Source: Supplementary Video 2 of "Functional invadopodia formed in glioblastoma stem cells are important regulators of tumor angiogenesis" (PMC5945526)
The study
The authors culture glioblastoma stem cells (GSCs, line GSC-2) from an adult patient's tumour and test in vitro how they adhere, move and interact with extracellular matrix and with normal endothelial cells, and what CD44, osteopontin and LIM kinases do in this.

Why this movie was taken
It belongs to a co-culture assay in which GSC spheroids are placed on top of a confluent monolayer of human umbilical vein endothelial cells (HUVECs). GSCs express GFP (green); HUVECs are unlabelled and visible only in the grey phase-contrast image. The text cites the movie for control spheroids, without LIM kinase inhibitor; whether these had the vehicle (DMSO) pretreatment is not stated for the movie itself. Single panel, 20× objective, spinning disk microscope, one frame every 5 min for about 21.5 h. No clock or scale bar is visible in the two frames seen; the delay between seeding and the first frame is not stated.

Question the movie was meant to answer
How do GSC spheroids and the endothelial monolayer beneath them behave over time when placed in contact?

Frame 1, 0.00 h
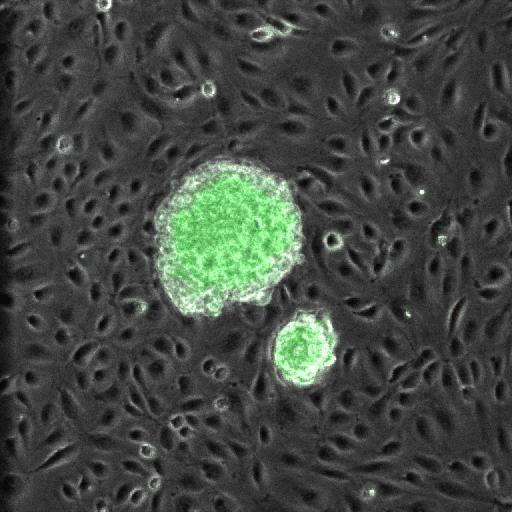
Two cell populations with opposite habits have been brought into contact. The glioblastoma stem cells grow as spheroids, holding to one another more than to any substrate, while the HUVECs form a flat sheet, each cell anchored to its matrix below and joined to its neighbours by junctions. For tumour cells to leave a spheroid, they must grip the endothelial cells or the matrix beneath and pull themselves outward. CD44, a receptor for hyaluronan and osteopontin, could provide grip, and LIM kinases, which inactivate the actin-severing protein cofilin, tune the actin turnover that drives protrusion. With no LIM kinase inhibitor here, the movie probes what the tumour cells do unaided, and whether the endothelium resists, retreats or is displaced.

At this point the two GFP-expressing spheroids are still compact: their margins are rounded, with a few cells bulging from the lower edge of the larger one, but none has clearly spread onto the endothelium. The larger spheroid's rim looks GFP-poor, which may reflect its thickness and focus rather than non-expressing cells. The HUVECs form a near-continuous sheet right up to both spheroids, with no cleared zone; what lies underneath is hidden. Scattered rounded HUVECs, some paired, are probably dividing or detaching.

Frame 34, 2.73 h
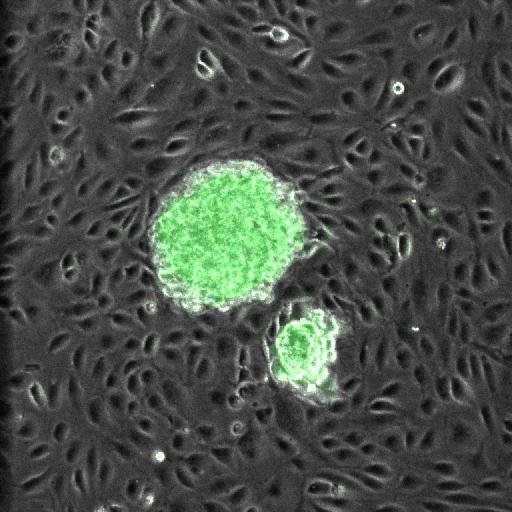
The glioblastoma stem cells have begun to grip what lies beneath them, and the small spheroid leads. Within the first half hour, its cells push out on one flank, at right angles to the direction of the large spheroid, with a few short spikes on the side facing its neighbour. Only from about 2.2 h does a flattened, fan-like sheet also spread on the far side, so the rounded margin becomes ragged. This speed suggests that existing receptors and actin-driven protrusion are at work, rather than growth.

The large spheroid stays compact, sending out only a few spiky processes from one flank from about 1.3 h. GFP now fills more of its rim, which supports the earlier reading of thickness and focus, probably as the spheroid settles.

Nearby HUVECs respond: on two sides of the large spheroid, most clearly at the spiky flank, they have become slender and point toward it. Pulling by tumour cells could orient them, but HUVECs near the spheroids drift away on average, so crowding or their own outward crawling fits at least as well. The sheet remains unbroken, with no cleared zone. One rounded HUVEC beside the large spheroid splits in two, supporting division.

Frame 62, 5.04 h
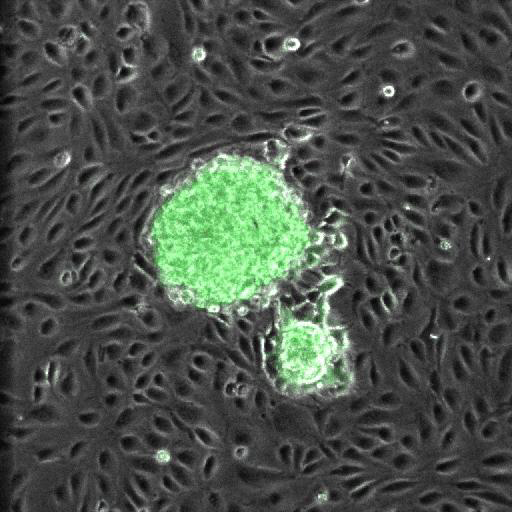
The glioblastoma stem cells are moving from gripping to outgrowth, and the large spheroid has now joined in. On the flank facing open endothelium, one spiky process gives way by about 3.9 h to a blunt-ended protrusion, then several partly GFP-positive ones by 5.0 h. A second cluster bulges from its upper shoulder, but is GFP-poor, so its identity is uncertain. The spheroid's main body widens only slightly: edge cells make most of the advance, while cohesion probably holds the core together.

The short spikes that the small spheroid already had on the side facing its neighbour lengthen into strands, from about 3.6 h and most clearly after 4.3 h. The strands could be following a cue from the larger spheroid or simply weaker resistance there; the movie cannot separate these.

Between the spheroids lie small dark patches separated by bright strands. They could be squeezed HUVECs, tumour cells or both, and no cleared zone is evident. HUVECs on the large spheroid's open flank now move away from it by about a third of a cell spacing per hour, which favours displacement over pulling inward. Above the spheroid, they lie along its margin as they did at the start, so that alignment is not a new response.

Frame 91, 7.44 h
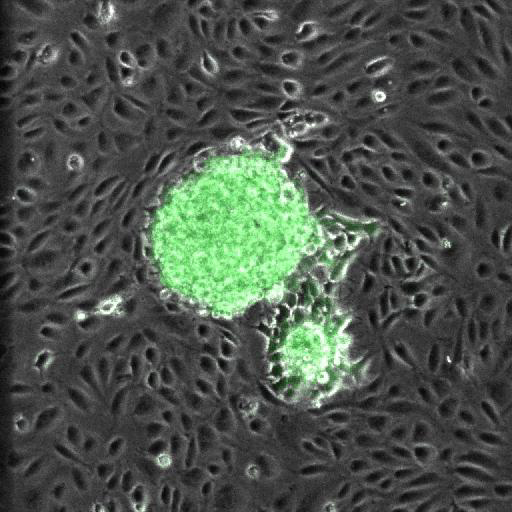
The glioblastoma stem cells of the two spheroids now form a continuous outgrowth across the gap between them. Separate strands fill into a GFP-positive mesh by about 5.9 h, which then thickens. GFP also tints some of the small dark patches there, so tumour cells are probably intermingled with endothelial cells, or lie above or below them.

The small spheroid seems to be feeding this spread, since its core loses its crisp outline as its edge becomes ragged and wide. The large spheroid's GFP-bright disc widens instead, by about 15% in area. Its flank protrusion jumps outward by 5.5 h, then creeps on and ends in a tapered GFP-positive tip, as expected if adhesion and contraction hold back actin-driven advance. The upper-shoulder cluster gains GFP at its base, making that part tumour cells.

One long unlabelled cell lying beside the large spheroid, probably a HUVEC, collapses between about 5.9 and 6.5 h into a shrunken, phase-bright body with fragments, as a detaching or dying cell would. This single loss does not open the sheet. Beyond the outgrowth, HUVECs stay largely continuous. Smooth, nucleus-poor ground beside the bridge could be stretched endothelium or early clearance.

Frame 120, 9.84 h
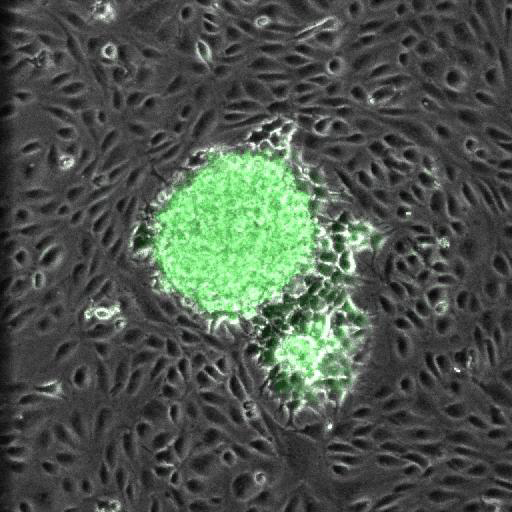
The glioblastoma stem cells are now advancing as a cohesive sheet rather than as separate strands. The recess between the large spheroid's flank protrusion and the bridge gains a continuous border by about 8.3 h, then fills with small, tightly packed, GFP-positive cells. This regular packing makes my earlier idea of extensive intermingling with HUVECs less likely: the outgrowth looks mostly tumour-derived.

The small spheroid keeps losing its compact core as its spiky-edged apron widens, suggesting that its cells are redistributing outward. The large spheroid's core still holds, but a GFP-positive bulge appears on its opposite flank from about 8.6 h, and spikes emerge along its lower rim later. Its shoulder cluster flattens into a GFP-poor mesh, still of uncertain identity.

HUVECs meet the outgrowth at a sharp boundary, and no HUVEC outlines are evident within it. This favours sideways displacement, though endothelium underneath could be hidden. Below the small spheroid, nucleus-poor ground with fine lines converging on its edge suggests stretched endothelium under traction.

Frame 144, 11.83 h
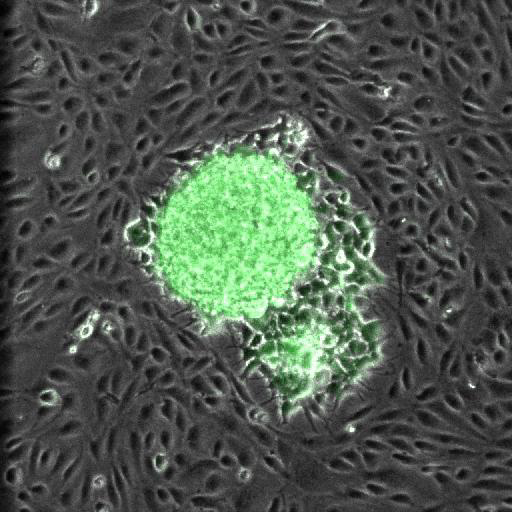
The glioblastoma stem cells are turning isolated protrusions into one broad front. The tapered tip on the large spheroid's flank did not keep leading: by about 10.8 h it had given way to an edge running along the flank, while cells beside it filled the recess toward the bridge. Higher on that flank, spikes are replaced from about 11.2 h by small, partly GFP-positive cells. Neighbours probably share traction through cell-cell adhesions, so leaders are absorbed as followers catch up.

Attachment differs around the large spheroid. The bulge on the opposite flank rounds up with a bright phase border and gains little ground, suggesting weak grip, although division is possible. The compact core does not shrink; its projected outline even widens slightly, so this view cannot tell how much the interior contributes. The small spheroid's core grows more irregular.

HUVECs beside the front lie increasingly parallel to it and drift away by roughly one cell spacing every six to seven hours. Their sheet is now about a third denser than at the start, which supports sideways displacement and crowding, though division could add cells. Fine fibres bristling from the small spheroid's margin could be tumour-cell protrusions or retraction fibres. Endothelium underneath remains unresolved.

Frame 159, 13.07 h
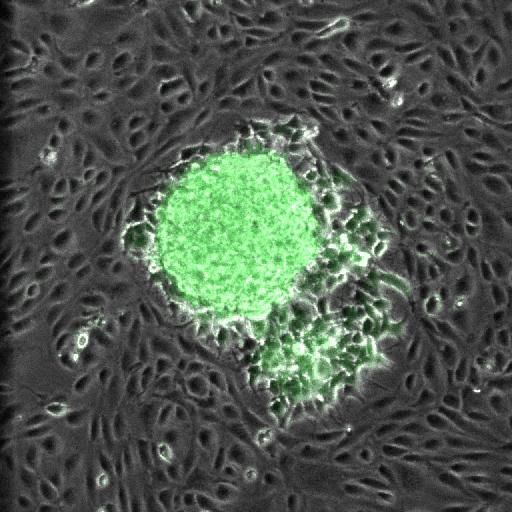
The glioblastoma stem cells are switching from smoothing their front to breaking it open again, so my earlier picture of leaders simply being absorbed was too one-way. From about 12.1 h, a pointed GFP-positive protrusion lengthens from the flank, and by 12.9 h it has become a strap that bends where it meets the HUVECs, perhaps because they resist it or guide it along their border. Behind it, smooth gaps open in the outgrowth, suggesting that traction at the edge locally outpaces cell-cell cohesion. No HUVEC outlines are evident in these gaps, which favours displacement, though thin cells could be missed.

The small spheroid's bright core breaks into a patchwork of separate GFP-positive cells, supporting outward redistribution. The large core barely changes, but spikes along its lower rim broaden into cell bodies. The opposite bulge loses its round outline and gains neighbours, so its grip is probably improving. HUVECs stay packed around the front, many aligned with its edge.

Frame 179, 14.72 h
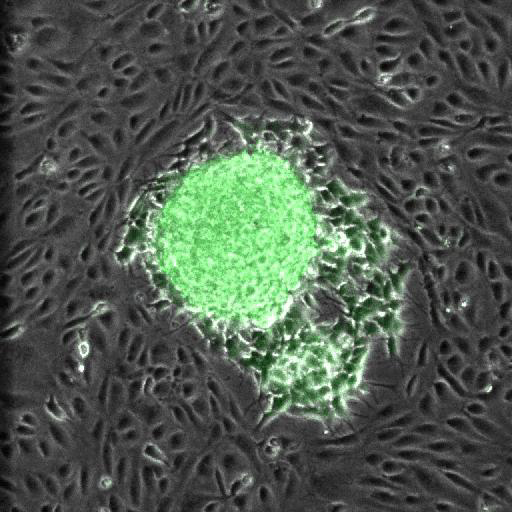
The glioblastoma stem cells are now remodelling their outgrowth under tension, with advance in some places paid for by retreat in others. The strap on the flank does not persist: by 13.9 h it has given way to short, triangular, GFP-positive cells, which then gather into a compact band with a tapered process pointing back along the small spheroid's flank. Behind this band, the small gaps merge from about 13.9 h into one hole crossed by fine strands, supporting traction exceeding cohesion.

The small spheroid's outer edge draws inward and becomes a smooth arc by 13.9 h, as if its cells share contractile tension. Fine lines left across the vacated ground are probably retraction fibres. The large core's lower margin straightens and bulges slightly toward the bridge, perhaps pulled by it.

The opposite bulge spreads into elongated GFP-positive cells, confirming better grip, and GFP now tints parts of the shoulder cluster, favouring tumour identity. HUVECs do not visibly refill the bared ground, though thin endothelium could remain.

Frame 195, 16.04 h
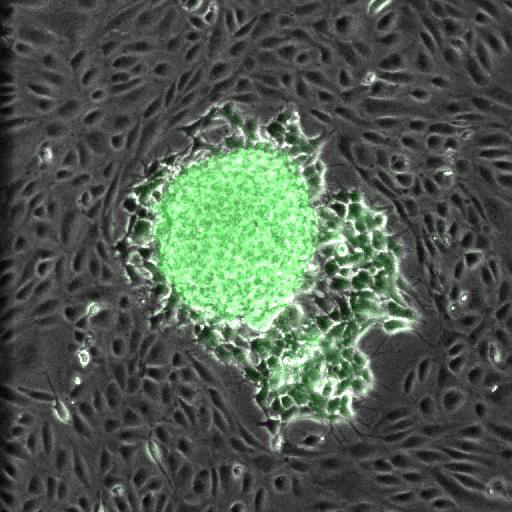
The glioblastoma stem cells mend one breach in their outgrowth while another opens. The hole behind the flank band narrows from about 15.1 h, and by 15.8 h roughly seven-tenths of its area is covered by small, partly GFP-positive cells. Tearing was therefore largely reversible, probably because neighbours crawl in and re-form contacts. On the other side of the band, from about 15.7 h, the sheet pulls apart from the shoulder cluster, and a smooth cleft deepens toward the large core, as if each side retracts when the link between them fails.

The process that trailed along the small spheroid's flank thins into a triangular cell that seems to leave the band and is absorbed at the small spheroid's edge by about 15.6 h. A smooth concave margin then spans the notch from there to elongated cells pulling out at the band's tip, as expected of a contractile edge held between anchors. Below the small spheroid, a strand similarly stretches to a rounded cell, leaving an arch.

The shoulder cluster spreads outward as GFP-positive strands around a gap, strengthening its tumour identity. HUVECs curve around this ring and enter neither the notch nor the cleft.

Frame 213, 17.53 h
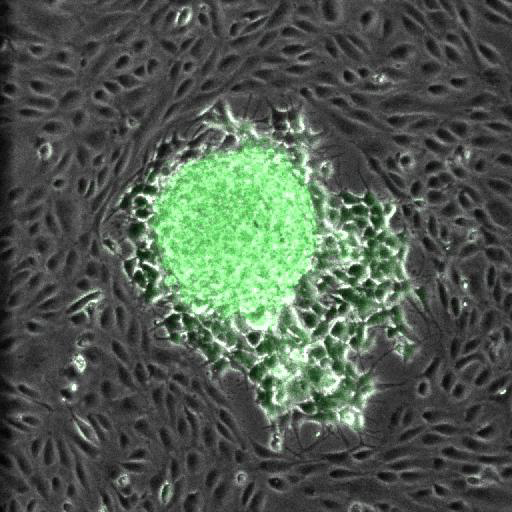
The glioblastoma stem cells are caught between pulling and holding together, so repair of their outgrowth proves unstable. The nearly covered breach beside the large spheroid widens again from about 16.3 h, is a clear smooth gap at 17.0 h, and is mostly covered again by 17.5 h. Cells probably re-form contacts repeatedly while traction keeps breaking them.

The cleft between the shoulder and the flank sheet widens instead of healing: by about 17.0 h its margins have drawn back to the large core, leaving branched fibres on the bared ground. Cells retreating from ground they held would leave such retraction fibres.

The anchor at the band's tip also fails. Its elongated cell rounds up by about 16.5 h and becomes grainy, perhaps blebbing or dying after losing grip. The concave edge it helped hold persists until about 17.3 h, then turns ragged, so other cells probably shared the load.

The shoulder loop contracts toward the large core, while cells on the lower rim spread into a broader GFP-positive sheet. The small spheroid flattens further into a patchwork, while the large core hardly changes. HUVECs still ring the outgrowth without visibly refilling the bared ground.

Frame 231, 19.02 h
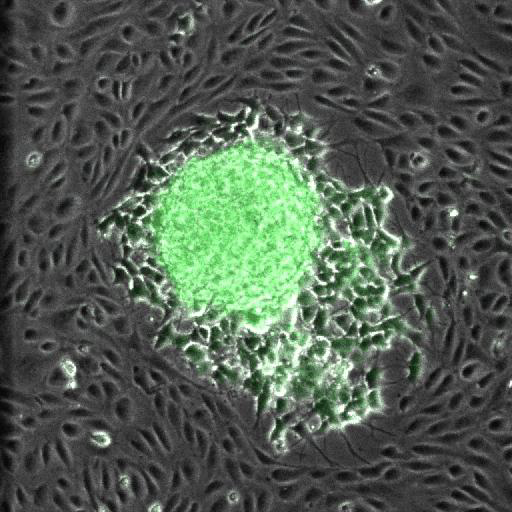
The glioblastoma stem cells are starting to let individual cells leave the outgrowth while most of it stays joined. At the flank band's tip, GFP-positive cells spread again by about 18.0 h, and by 18.8 h one elongated cell lies separate in the notch. If it is the grainy cell I suspected of dying, it recovered. Its grip on the ground probably now exceeds its hold on neighbours. Nearby, a star-shaped cell extends processes toward the HUVECs from about 18.3 h, and a few slim GFP-positive cells sit at their border.

Behind this edge, no large breach reopens, so the repaired sheet is holding better. GFP-positive cells line up along the base of the cleft below the shoulder, re-linking the sheet next to the large core while the outer cleft stays bare. The shoulder strands merge into a collar of slender cells along that core, which does not shrink, while the opposite flank advances to a point. The small spheroid keeps dissolving into a patchwork.

HUVECs still curve around the outgrowth without visibly refilling the fibre-crossed bare ground, consistent with continued displacement, though thin endothelium cannot be excluded.

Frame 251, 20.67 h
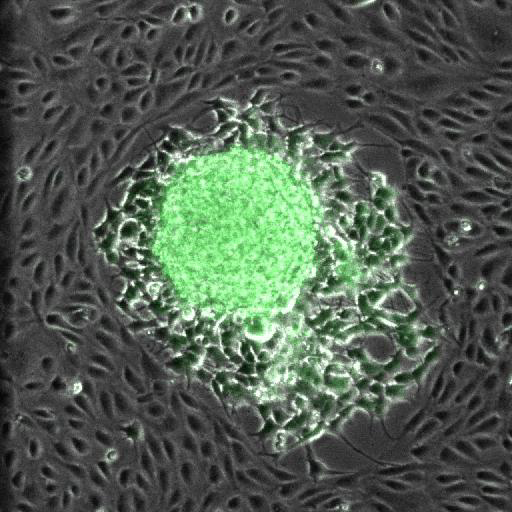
The glioblastoma stem cells bring the departing cell back into the outgrowth, so its separation did not last. By about 19.6 h cells have crowded into the notch, and from 19.85 h they enclose a small gap there. It enlarges into a smooth-edged hole while its bordering cells elongate around it, and a second, angular gap opens nearby by 20.4 h. Such chains of stretched cells suggest that contacts can carry tension even where the sheet is thin.

The small spheroid has lost most of its remaining core to flat, spindly cells. The collar widens around the large core and sends pointed GFP-positive cells out into the cleft below the shoulder, so that cleft is being recolonised from the tumour side. The core itself does not shrink, so a compact reservoir persists.

Among the HUVECs, a lone bright-edged cell that has crawled over or through the sheet for hours, trailing a long process, flattens from about 19.6 h into a dark, star-shaped form. It could be a stray tumour cell, but it has no GFP clear of its bright phase edge, so its identity stays open. Surrounding HUVECs curve around a nucleus-poor halo, supporting displacement, though thin endothelium could remain there.

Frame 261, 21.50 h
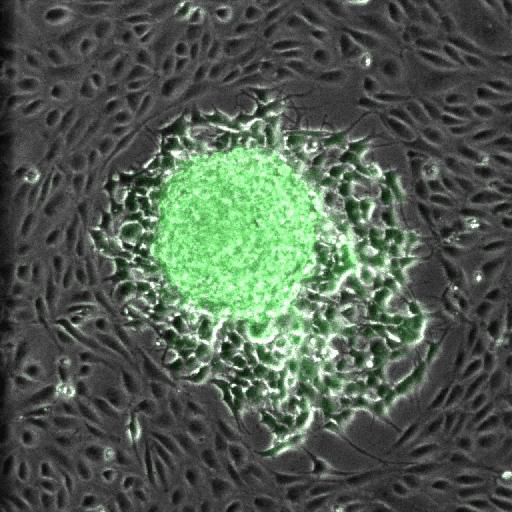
The glioblastoma stem cells close old openings by crawling in while a link at their edge gives way. From about 20.8 h the round hole is squeezed into a slit as neighbouring cells enter it, and it is largely filled by about 21.3 h, when the angular gap has also shrunk. A separate crescent just outside the hole does the opposite. It widens as the stretched chain bordering it parts: the upper cells gather into a compact GFP-positive group, the lower ones remain an elongated strap, and the crescent opens outward as a notch crossed by fine fibres. Traction probably exceeded that contact's strength.

The cleft that had split the shoulder from the flank sheet is bridged by GFP-positive cells by about 21.3 h, making the collar nearly continuous again. The lone star-shaped cell among the HUVECs narrows to a bright-edged spindle by about 21.25 h; its identity stays uncertain.

By the end, the small spheroid has largely become outgrowth, while the large core persists inside a shifting collar. HUVECs still ring them at a fibre-crossed, nucleus-poor halo without visibly refilling it. Overall, the endothelium seems displaced sideways rather than mixed with the tumour cells, though thin or hidden endothelium cannot be excluded.

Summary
Glioblastoma stem cells left the spheroids by gripping what lay beneath and pulling outward while staying mostly joined. At 0 h both spheroids were compact on a near-continuous HUVEC sheet. The small one began spreading from one flank within half an hour, the large one's edge from about 1.3 h, and by 7.4 h a GFP-positive outgrowth joined them. By 13 h it was a broad front, and by 21.5 h a collar surrounded the large spheroid and the tumour footprint was about 3.5 times its starting area. The small spheroid largely dispersed into this outgrowth. The large core did not shrink: its GFP-bright disc roughly doubled in area, mostly by filling its own rim in the first hours, so settling or flattening may contribute and the source of the spreading cells is unknown. From about 13 h holes and a deep cleft opened, closed and sometimes reopened, probably as traction exceeded and cohesion restored cell-cell contacts. A cell separate at 18.8 h was reincorporated. HUVECs drifted away from the front, packed more densely and lined up along it, leaving nucleus-poor, fibre-crossed ground between. One probable HUVEC collapsed at about 6 h. Adhesion receptors and LIM kinase-regulated actin turnover could drive this, but the movie shows neither.

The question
Largely answered for what lies beside the spheroids, not for what lies beneath. The spheroids adhere, spread and merge as a cohesive outgrowth, clearly seen by comparing 0, 7.44, 13.07 and 21.50 h. The endothelium beside them is displaced: HUVECs near the front move outward throughout, about one cell spacing every six to seven hours, at a pace similar to the front's mean advance, and their density rises by about 40%. Of those that could be followed from ground later taken by the tumour, most moved outward. The number of visible HUVECs ends near its starting value although the tumour has taken roughly a quarter of their ground, which fits crowding more than simple overgrowth, though division and traffic across the field's edge also count. The monolayer does not visibly refill the bared ground. Unlabelled HUVECs could still be hidden under tumour cells or too thin to see. Without an inhibitor-treated comparison, or a monolayer without spheroids, the movie says nothing about LIM kinase's contribution and cannot show how much HUVECs would move anyway. Ovarian cancer and endometriosis spheroids likewise push mesothelial cells aside and disperse into the space (PMC12110144).

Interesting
First, a nucleus-poor halo separates HUVECs from much of the front (17.53 and 21.50 h), and HUVECs well ahead of the front already drift outward. This could reflect contact repulsion passed through the sheet, pushing, matrix changes or stretched thin endothelium. In other cells, Eph-ephrin repulsion can sharpen such borders (PMC5550979). I am fairly sure the halo exists, but unsure whether it is empty. VE-cadherin and membrane labelling of HUVECs, then Eph/ephrin blockade, would test this.

Second, the small spheroid disperses while the large core persists. Size may set how many cells can reach the substrate: in mesothelial clearance, smaller spheroids clear more area relative to their size (PMC12110144). The spheroids may also differ in cohesion. The contrast is clear, but there is only one of each, and a hidden loss of height is possible. Size-graded spheroids imaged in three dimensions would test it.

Third, holes and a cleft repeatedly open and heal in the outgrowth, suggesting a balance between traction and cohesion. I am confident of the openings, less so of the cause. Traction force microscopy, laser cutting of stretched chains, and myosin or cadherin inhibition would test it.

